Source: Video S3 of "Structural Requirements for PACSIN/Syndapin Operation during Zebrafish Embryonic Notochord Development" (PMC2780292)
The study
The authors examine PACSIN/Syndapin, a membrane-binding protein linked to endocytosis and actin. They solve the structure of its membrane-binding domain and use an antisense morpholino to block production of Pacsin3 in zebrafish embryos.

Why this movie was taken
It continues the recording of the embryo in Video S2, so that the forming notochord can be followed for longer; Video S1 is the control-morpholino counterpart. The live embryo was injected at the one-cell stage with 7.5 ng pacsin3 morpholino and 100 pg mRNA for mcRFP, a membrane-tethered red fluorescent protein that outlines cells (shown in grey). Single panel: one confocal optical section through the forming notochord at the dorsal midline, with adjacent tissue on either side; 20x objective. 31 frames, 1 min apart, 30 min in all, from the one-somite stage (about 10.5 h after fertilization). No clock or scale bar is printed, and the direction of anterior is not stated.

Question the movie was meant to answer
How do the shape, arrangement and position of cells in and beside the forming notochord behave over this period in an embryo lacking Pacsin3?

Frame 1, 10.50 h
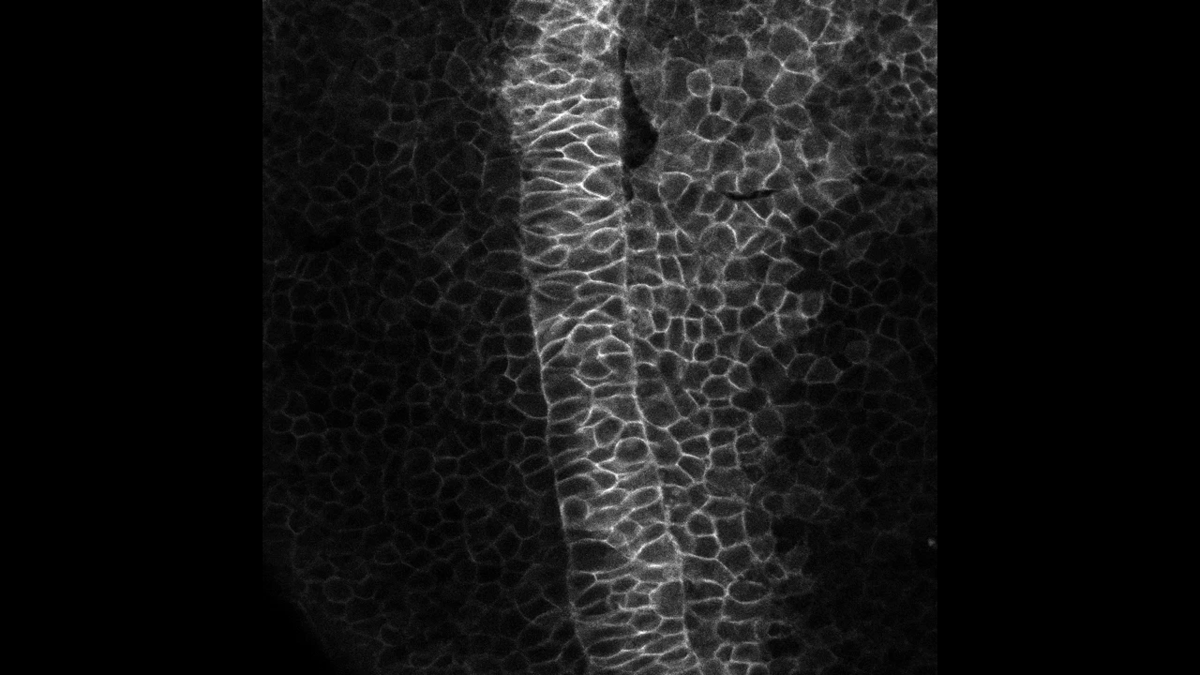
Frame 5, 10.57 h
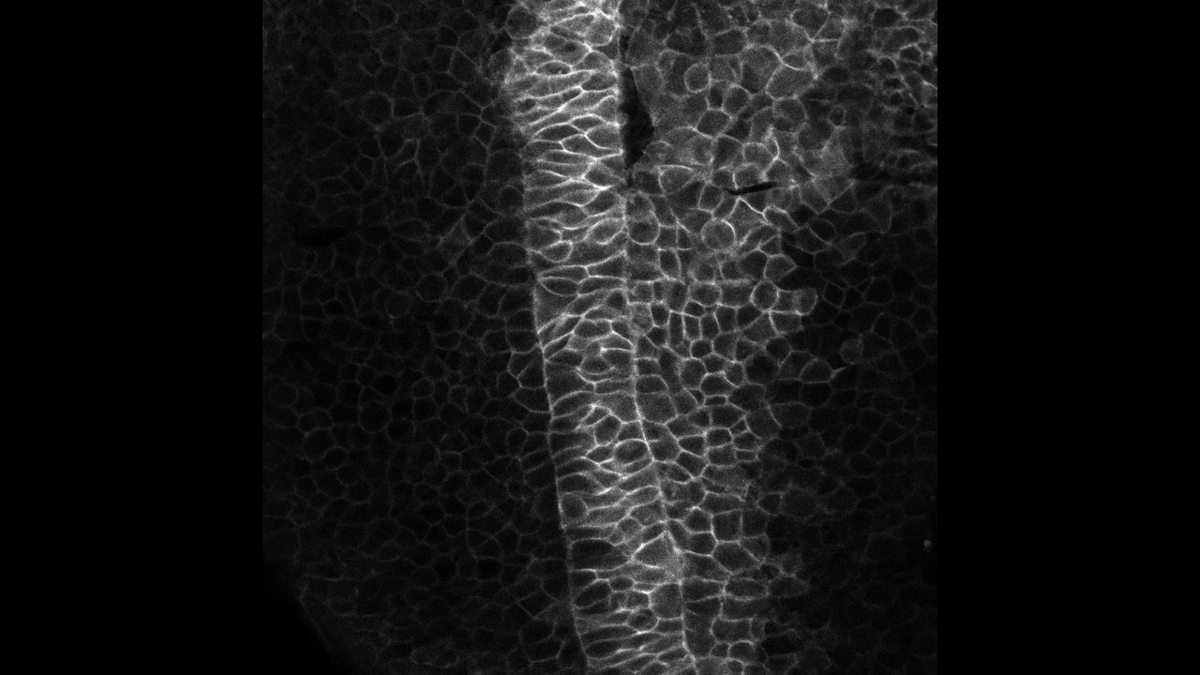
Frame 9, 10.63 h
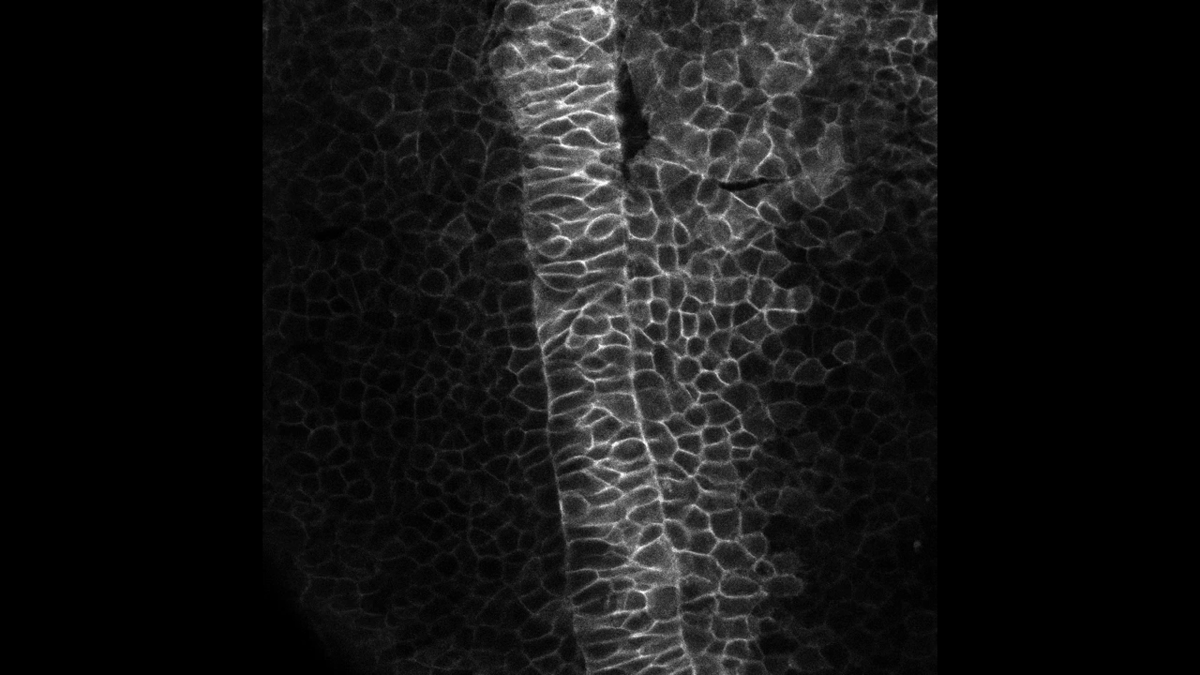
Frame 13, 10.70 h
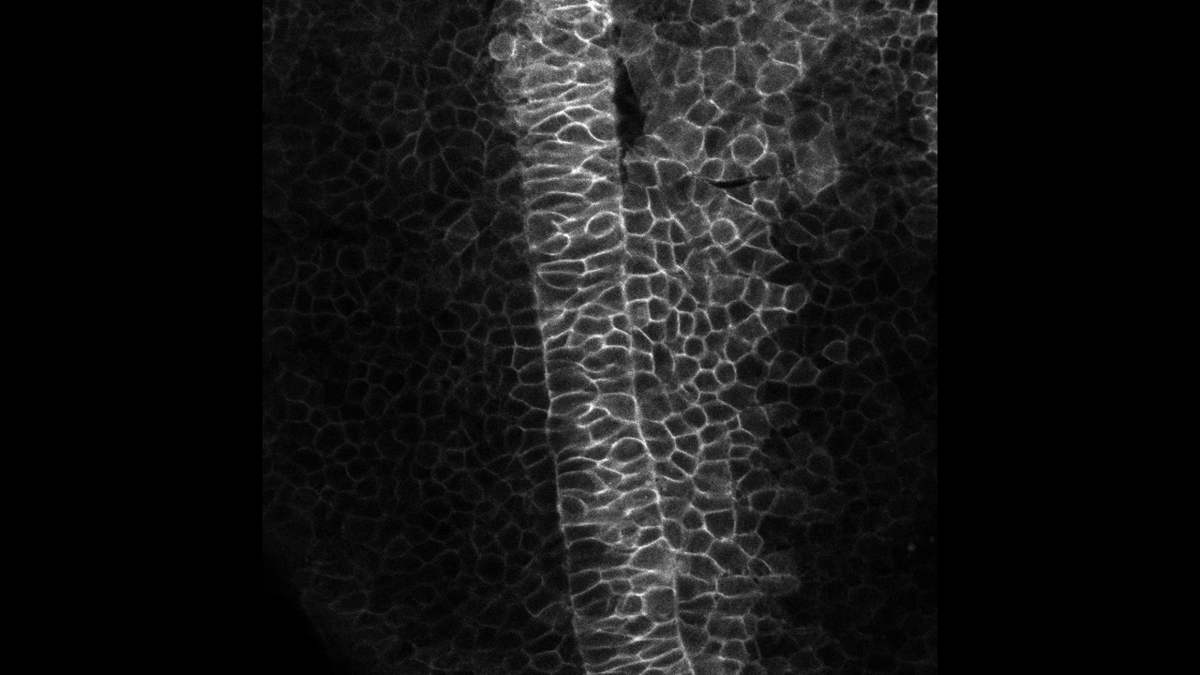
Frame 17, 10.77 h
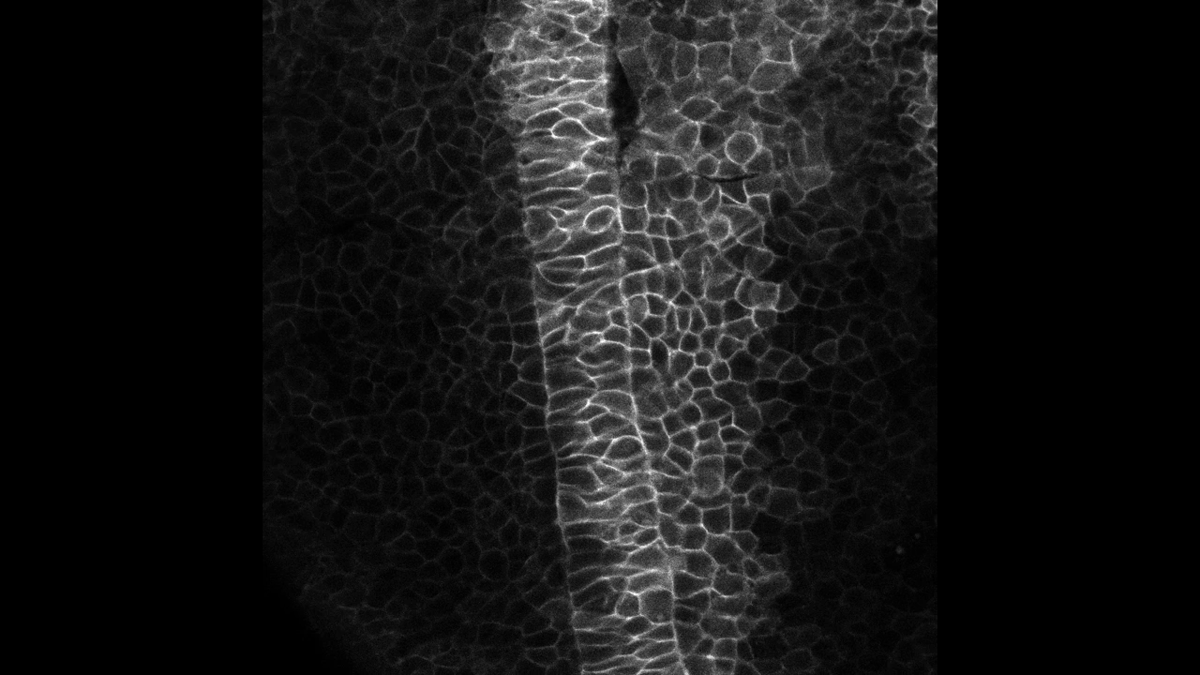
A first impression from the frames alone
The rod narrows and lengthens although few cells change neighbours, so where the tissue strain comes from is unexplained. The notes give about 12% narrowing and 9% axial spreading, which roughly conserves area in the section, yet most neighbours persist. If neighbours are fixed, tissue narrowing should make cells shorter across the midline and taller along the axis. Instead many cells stay elongated and their edges become slightly more transverse. One way to reconcile this is that opposing cells slide their tapered tips further past each other, increasing mediolateral overlap before full exchange; the transient doubling of one tip-to-tip contact fits this. Pacsin3 loss might leave sliding intact but impair the final step, when a cell reaches the far boundary and a single file forms. The mechanism is inference, and exchanges at other depths are possible.

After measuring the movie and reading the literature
Narrowing rod rearranges cells without shortening them
As this Pacsin3-depleted notochord narrows and lengthens, its cells do not get shorter across the midline, so they must be rearranging; persistent neighbours slide past one another and a minority of contacts swap, as in ordinary intercalation, but I could not measure the swaps well enough to say which of the two carries more of the change.

During notochord formation, mesodermal cells elongate across the midline and wedge between one another, making the rod narrower and longer. The first reader saw this Pacsin3-depleted rod narrow while most neighbours stayed together, and suggested that tips slide past each other while the final exchange fails.

What cannot be settled comes first. The files hold one optical plane, one mild morphant embryo and one control, so 3D movement, force and Pacsin3 as cause are untested. Automatic tracking counted 19 lost and 18 gained contacts among 83 cells, but when I checked all 37 by eye, 13 were clean, 12 doubtful and 12 label errors. I therefore cannot say whether swapping or sliding contributes more.

The observation itself is confirmed. Rod width falls 14%, matched tissue stretches about 8-10%, and 161 of 180 scorable contacts persist. Cells do not shorten across the midline: 83 tracked cells go from 37.9 to 38.6 px, and separate segmentation gives a ratio of 1.00-1.03. A strain of about -0.21 is therefore not carried by cell shape. Cells must be rearranging in the plane, through it, or both.

Both expected signs of in-plane rearrangement are present. Links between persistent neighbours deform with the tissue (-0.23), which supports the sliding part of the first reader's idea. Some contacts do swap, and the automatic losses are mainly axial and gains mainly mediolateral, as convergent extension requires. Columns across the rod fall from about 2.4 to 2.1. Plane change also matters: in-plane area drops 5-7%, and in the lower band cell number rises while cell area falls.

A specific block of the last step is not supported. Control links slide the same way and control shape change is also near zero. Gained contacts audit equally well in both embryos (8 clean of 18 each). Control mainly goes faster, covering similar strain in 15 minutes rather than 30, though stages are not matched. That the morphant is only slower remains a suggestion.

The source paper reports the narrowing and attributes it largely to compression by lateral cells (Figure 6). Constant cell length argues against simple squashing, but compression could still force rearrangement. Exchange of neighbours in zebrafish axial mesoderm was already counted in wild type and gon4l mutants (PMC5882663). This is a familiar process seen in one more condition, and the apparent paradox is mostly the normal state of an intercalating tissue.

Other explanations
1. The first reader's version: sliding carries the strain and Pacsin3 loss blocks the final exchange. About 10%. FOR: kept links shear by -0.23 with unchanged cell shape, and verified swaps are few (13 clean of 37). AGAINST: control kept links shear the same way (-0.22, -0.21); clean swaps do occur in the morphant; gains audit alike in both (8 clean of 18 in morphant, 8 of 18 sampled in control). Kept links follow tissue strain in any intercalating tissue, so sliding alone is not diagnostic.
2. Passive squeezing that shortens cells across the midline: about 5%. AGAINST: ML length unchanged. Compression that forces swaps or sliding is not excluded and fits the best explanation.
3. Cells entering or leaving the plane make most of the apparent rearrangement: about 10%. FOR: 5-7% area loss; in the lower band segmented cell number rises 12-17% and mean cell area falls 15-19%; cells appear between former neighbours. AGAINST: in the mid band cell number stays within 4% and ML length is still constant. Needs 3D data.
4. Tracking or label noise: real for about one third of the counted changes (12 of 37), but it does not explain the width, stretch or cell-length results.

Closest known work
Nearest opened: PMC5882663 (Gon4l, passages). Same: neighbour (T1) exchange counted from segmented time-lapse of zebrafish axial mesoderm over 90 min, wild type against mutant, with ML-elongated cells. Different: another gene; no split into cell shape, kept-link and swap contributions in the passages read. Left as new: only that ML cell length stays constant during narrowing in one mild pacsin3 morphant, which disagrees with simple squashing.
PMC2780292 (source, opened): same movies; narrowing attributed to compression.
PMC7250581 (Nodal/PCP, opened in passages): polarised ML intercalation; no matching accounting seen.
PMC2966392 (Ciona notochord) and PMC11068353 (active or passive intercalation): not opened, search listing only.

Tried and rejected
Plain watershed over-segmented (about 300 pieces); replaced by boundary-contrast merging at three thresholds. One all-frame run gave no output. My first version leaned on automatic swap counts; the full eye audit showed about a third wrong and a third doubtful, so the claim that swaps account for most of the strain was withdrawn. Border-contact counts in tracked cells were weak (6 gained, 2 lost). Divide-by-zero warnings in a check were not traced; reported shape values are finite. Video S4 not measured. The 'transient doubled tip-to-tip contact' was not traced. 3D tracking and force tests cannot be run on these files.

